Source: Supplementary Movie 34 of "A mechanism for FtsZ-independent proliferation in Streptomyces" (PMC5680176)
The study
FtsZ is the central protein of bacterial cell division and is essential in almost all bacteria. Streptomyces grows as branching filaments (hyphae) that extend from their tips. The authors deleted ftsZ in S. venezuelae and study what happens to the mycelium and its pieces after mechanical or enzymatic (lysozyme) damage.

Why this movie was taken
It is one of a series following small pieces of ΔftsZ mutant mycelium, broken by repeated passage through a pipette tip and loaded into a CellASIC ONIX microfluidic chamber, which selects small fragments (typically 5-10 µm). Growth medium flows through at about 32 °C. The image is a single greyscale panel, apparently phase contrast (cells dark), with no fluorescent marker apparent. The large, dark, rounded objects with bright halos are not identified in the text. The exact medium (probably TSB) and frame interval are not confirmed for this movie; the methods give 5-15 min between images. No clock or scale bar is seen in the frames supplied.

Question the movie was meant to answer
What happens to an individual mutant fragment over time, and if it changes, where and in what way?

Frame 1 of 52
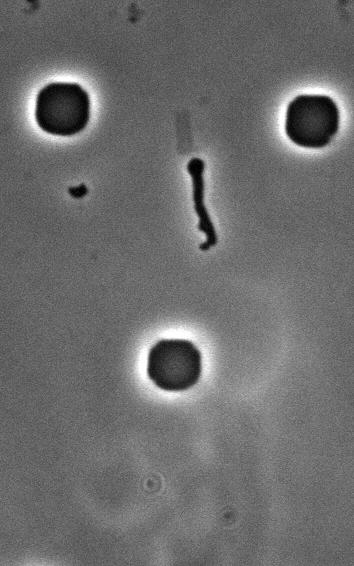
The subject is a fragment of *Streptomyces* mycelium that has survived breakage. Normally a hypha lengthens by inserting new wall at its tip, organised by the polar protein DivIVA, and branches by setting up new tips along its side walls. FtsZ is not needed for that growth, but it builds the occasional cross-walls. Without them, a broken ΔftsZ hypha may drain unless its membrane and wall reseal. Some barrier could remain: in *S. coelicolor*, membrane partitions between stretches of hypha form even without FtsZ (PMC4990651), and whether they exist here is unknown. The experiment asks whether a sheared piece can reseal and rebuild a growing tip, and where.

The central fragment still holds dense contents: it is uniformly phase-dark, with a rounded, swollen knob at one end and small side projections and a hooked end at the other, possibly branch stubs. Beyond the knob lies a pale, straight-sided strip, roughly in line but nearly twice as wide as the hypha. It could be emptied, flattened wall or other residue, so it does not establish that the knob is a sealed break. One image cannot show whether the fragment is alive or growing.

A much smaller dark piece nearby may be another fragment or debris. The similar-sized, blocky haloed bodies are probably chamber supports rather than cells.

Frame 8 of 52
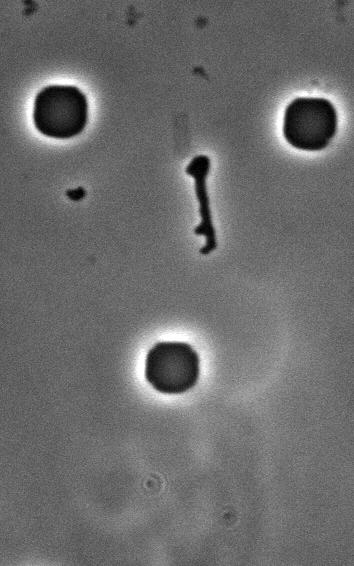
The fragment is alive and growing again, mostly at its swollen end. The knob enlarges by about half and, from about frame 5, loses its round outline, pushing out a blunt shoulder on one side and a broader lobe opposite. Water uptake alone would tend to round it up, so uneven wall insertion is likelier, perhaps with DivIVA gathering at one or two new growth zones. Neither lobe is yet a narrow, elongating tip. A side projection near the hooked end also becomes a more distinct stub, a possible second growth site, while the shaft keeps its width. The dense contents are retained, as expected if any breaks have sealed.

The shaft straightens early, by frames 2-3, which is probably settling or recovered turgor rather than growth. The small neighbouring piece does not grow.

The pale strip beyond the knob stays fixed relative to the supports while the fragment shifts, so the two are not rigidly joined. It also fades a little, which would be odd for a moulded chamber feature and fits emptied wall or other residue left on the surface. It remains no evidence that the knob is a sealed break.

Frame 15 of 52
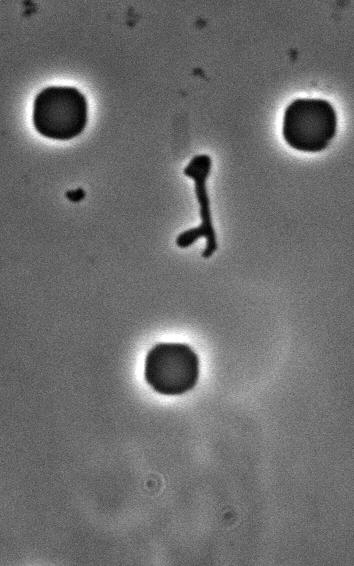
The fragment has now established a true polar growth site, on the side stub near the hooked end rather than at the knob. The stub lengthens slightly by frame 10, then extends outward in every later frame, becoming a branch roughly three times its length at frame 8. Sustained extension along one axis fits wall insertion at a new tip, presumably directed by DivIVA, better than turgor bulging through a weak wall, which would tend to make a sphere. The rounded end is wider than the parent shaft, so the growth zone may still be broad and not yet focused into a normal hyphal tip.

The shaft stays dark and equally wide, so the branch is probably filled by new biosynthesis rather than just displaced cytoplasm. The knob's shoulder sharpens only slightly, so the main growth has shifted away from the swollen end. Whether the stub was a broken branch or a new outgrowth remains unclear.

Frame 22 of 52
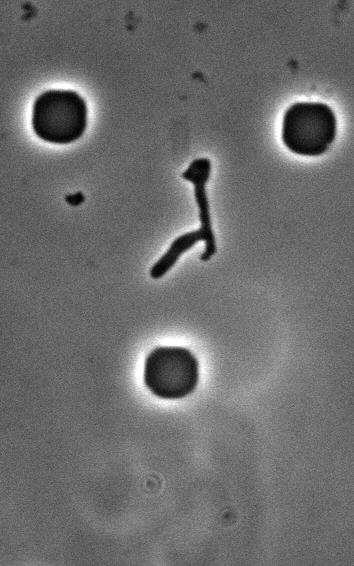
The new tip has become the fragment's dominant growth site and has focused into something close to normal hyphal extension. The branch more than doubles in length, advancing steadily through the interval. Its earlier swollen end now lies partway along it as a slightly thickened stretch, with a narrower cylinder continuing beyond. That is the pattern expected when older wall stays put and new wall is inserted ahead of it; swelling along the whole branch would not leave such a marker. The growth zone, broad at frame 15, has probably tightened as DivIVA and the wall-synthesis machinery concentrated at the pole.

The branch also bends from about frame 17, turning away from the knob as it extends, perhaps because wall was inserted unevenly around the tip.

The parent shaft and hooked end barely change, and the knob's shoulder becomes only a little more pointed. The fragment therefore seems to be channelling most of its biosynthesis into one pole, without needing FtsZ to rebuild it.

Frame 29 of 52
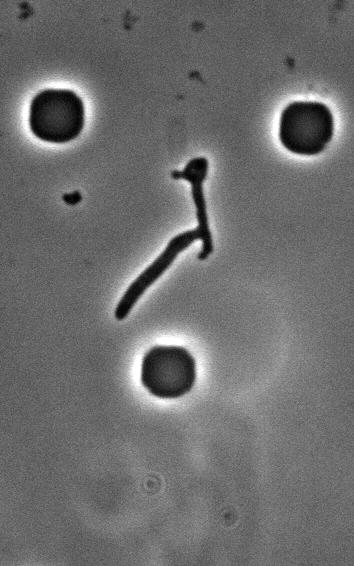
The fragment now has two active growth sites: the established pole keeps extending, and the dormant shoulder on the knob has broken out as a new one. After barely changing through frame 25, the shoulder narrows into a thin peg by frame 27 and lengthens through frame 29, ending in a slightly rounded tip on a narrower neck. A swelling driven by turgor alone should stay broad, so this focusing suggests that DivIVA and the wall-synthesis machinery have gathered at a small spot there. It also supports reading the shoulder as an early growth zone that stalled before committing.

The first branch nearly doubles in length, and its tip speeds up, ending the interval about a third faster than it began. Its thickened stretch near the base stays put, again placing growth at the tip. The second site therefore does not visibly slow the first, perhaps because the larger cytoplasm now supports more synthesis. The shaft and hooked end stay inert, so repair here means making new poles rather than lengthening old wall.

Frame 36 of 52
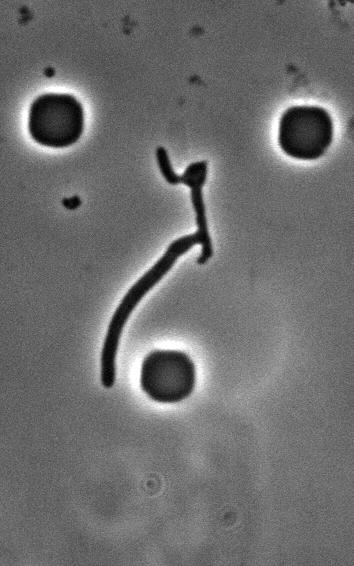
Both new poles are now building hyphae, and the knob's outgrowth has gone from peg to true branch. The peg's end first swells into a bead on its thin neck by frames 30-31. From about frame 32 its tip turns sharply away from the shaft and lengthens in each frame, roughly doubling its pace at frames 35-36, and makes a cylinder wider than the neck it came from. The neck does not widen, so it is probably slightly older wall fixed at its original width while the growth zone beyond it broadened. The branch forming this way favours a newly organised DivIVA-driven pole over a passive bulge.

The first branch lengthens by more than half at a nearly constant pace, so the second pole still does not visibly drain it. Its newest stretch curves toward the nearby support without visible contact, so deflection by an obstacle is unlikely; slightly uneven wall insertion at the tip is a better guess.

The knob has also become more angular, with a pointed corner that may be a third growth zone, though it is not yet extending. The shaft and hooked end stay inert.

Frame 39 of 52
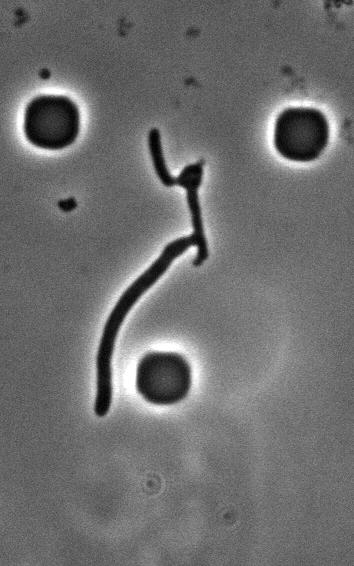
The fragment is now growing at two poles of comparable pace, and the knob's branch has become a committed hypha. That branch lengthens by roughly two-thirds beyond its bend, keeping an even width. Its tip advances about three-quarters as fast as the first pole, which moves on at a steady rate. The younger pole has probably assembled a fuller DivIVA and wall-synthesis complex, and the shared cytoplasm still supplies both tips without an evident trade-off.

The first branch passes alongside the support without visible contact, and its newest stretch now tilts slightly away. This reversal of the earlier curve fits small shifts in wall insertion around the tip better than attraction to the support or deflection by it.

The knob's pointed corner draws out into a short, thin spike by frame 39, strengthening the case for a third growth site, though sustained extension is not yet shown. The bends and thickened stretch behind the tips keep their shape, and the shaft and hooked end remain inert.

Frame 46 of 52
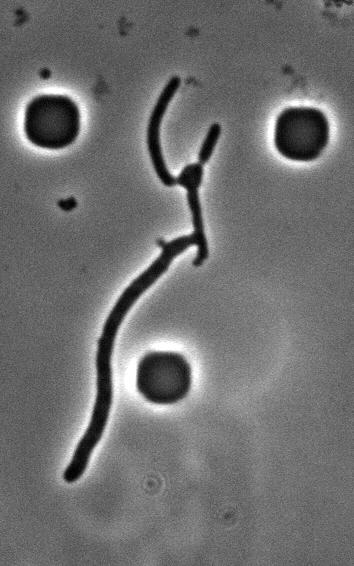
The knob's spike has become a third growing pole, and the fragment is starting to branch from wall made since the damage. The spike's end swells into a small bead on a thin neck by frames 40-41, then draws out into an even cylinder. The neck stays narrow, as it did in the knob's earlier branch, so each pole probably broke out through a small opening in old wall and widened as its DivIVA complex grew.

Around frames 44-45 a fourth site appears: a peg on the outer side of the bend at the first branch's thickened stretch, clearer by frame 46. From frame 44 a slight bump also marks the outer side of the curve beside the support, too small to call a growth site. In wild-type *Streptomyces*, DivIVA left behind by the advancing tip seeds side branches, and branches tend to emerge on the outer side of curved hyphae (PMC3297577). The same may be happening here.

The first pole speeds up by about a fifth and the second by more, averaging roughly three-quarters of the first's pace, so neither is visibly starved. Branching evidently needs no FtsZ. The peg's extension is not yet established, and the old shaft and hooked end remain inert.

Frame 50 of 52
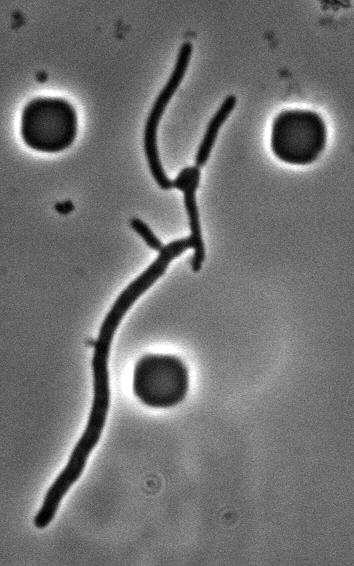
The fragment is now becoming a small branched mycelium: the fourth site has committed to tip growth and a fifth is starting. The peg on the first branch's thickened stretch swells into a bead on a narrow neck by frame 47, then lengthens in every frame into an even cylinder. It repeats the sequence seen at the knob's third pole, although this wall was made after the damage, so old wall is not needed for the narrow neck.

Farther along the same branch, the slight bump on the outer side of the curve beside the support sends out a thin peg by frames 49-50. The tip passed there at about frames 30-31, so this pole broke out some 18 frames later, against roughly 30 for the fourth. This stretch is ordinary cylinder, so a once-broad growth zone is not required; DivIVA shed by the advancing tip is the likelier seed, as in wild-type branching.

The first pole remains fastest and is still accelerating slightly, the second advances about four-fifths as fast, and the third is only slightly slower. The old shaft stays inert, but the hooked end does not: it swings into line with the shaft over frames 47-49, and a faint swelling shows on its inner side at frame 50. A small turn of the hook would explain the straightening, while the swelling could be an early outgrowth.

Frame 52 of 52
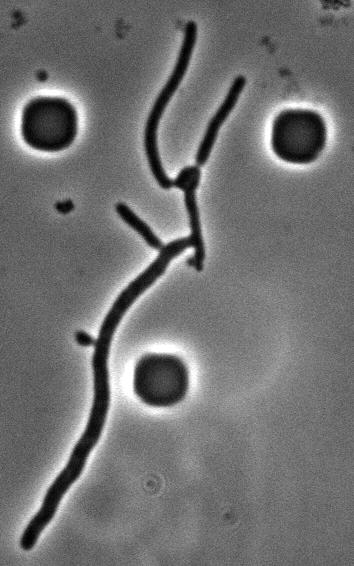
The fragment ends the movie as a small mycelium with four extending tips and a fifth pole forming. The peg beside the support swells into a bead on a thin neck by frame 51 and a larger, oval bead by frame 52. It is following the same sequence as the third and fourth poles: a narrow breakout, then a wider growth zone, probably as DivIVA and wall-synthesis proteins accumulate. It has not yet become a cylinder.

The fourth branch lengthens by about half and now advances about as fast as the second and third, at roughly four-fifths of the first pole's pace. New poles therefore reach near-full speed within a few frames, without visibly slowing the others.

The faint swelling on the inner side of the hook becomes a distinct bump by frame 51 and a darker, rounder one by frame 52. The hook hardly moves over these frames, so a sixth outgrowth is likelier than a further turn, though two frames cannot show sustained extension.

Overall, this fragment recovered without FtsZ by building new poles while its original shaft barely changed.

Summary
*Streptomyces* hyphae grow by inserting wall at tips, normally organised by DivIVA, and this machinery can run without FtsZ. This ΔftsZ fragment kept its dense contents and recovered by building new poles, while its original shaft barely changed. If frames were 5–15 min apart, the movie covers about 4–13 h.

The knob first swelled unevenly (frames 1–8). A stub near the hooked end then began extending (about frame 10) and by frame 22 was a steadily lengthening hypha. A second pole broke out from the knob at frames 25–29, formed a bead at 30–31 and was a true branch by frame 36. A third arose there around frames 39–41. A fourth appeared on the new branch at frames 44–45. A fifth, marked by a slight bump from frame 44, broke out farther along it at frames 49–50 and was still a bead at frame 52. A possible sixth began on the hook at frames 50–52. The thickened stretch near the first branch's base stayed put, placing growth at the tip. The fragment ended as a small branched mycelium.

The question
The movie answers clearly what happened to this fragment: it survived, resumed polar growth and branched repeatedly. Frames 8–22 show recovery, and frames 29–52 show added poles.

It answers "where" in part. Growth began at a side stub, then at two places on the swollen knob, and only later on new wall. The shaft did not lengthen appreciably. The true break sites are unknown, so I cannot say whether poles formed at damaged ends, at old branch stubs or at entirely new sites.

It does not show how. Resealing was not seen directly and DivIVA was unlabelled. In Supplementary Movie 35, whose strain I could not confirm, one end of a fragment empties between two frames while the rest stays dense and later branches, so partial lysis with survival can happen in this set. One fragment here, without an intact or wild-type comparison, cannot show how often this happens or whether losing FtsZ changed it.

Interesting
The later poles emerged through a narrow neck, swelled into a bead, then became a cylinder (frames 27–36, 39–46, 45–50). The growth zone may start small and widen as DivIVA accumulates. The shape sequence is clear and the cause is a guess. DivIVA-mCherry with a fluorescent D-amino acid could show whether cluster size predicts width.

The new branches are all wider than the shaft, the first by about half and the others by roughly a quarter to a third (frame 52), and the widest is also the fastest. Width may be set afresh at each pole, with wider tips holding more wall-synthesis machinery. I am confident of the widths, but one fragment cannot establish a link to speed. Measuring width, DivIVA and speed across many tips would test it.

The first pole sped up as others formed: its advance per frame more than doubled between frames 15–22 and 50–52, with a plateau around frames 31–39. Growing biomass may supply all tips. I am fairly sure of the acceleration, provided the frame interval was constant. Severing or laser-ablating one branch while tracking the others would test sharing.

The fourth and fifth poles both arose on the outer side of a bend, about 30 and 18 frames after the tip had passed. In wild-type *Streptomyces* most branches start from DivIVA shed by the passing tip, and branches tend to emerge on the outer side of curves (PMC3297577). Two sites fit that pattern but cannot prove it; labelled DivIVA would show whether a focus waits there.

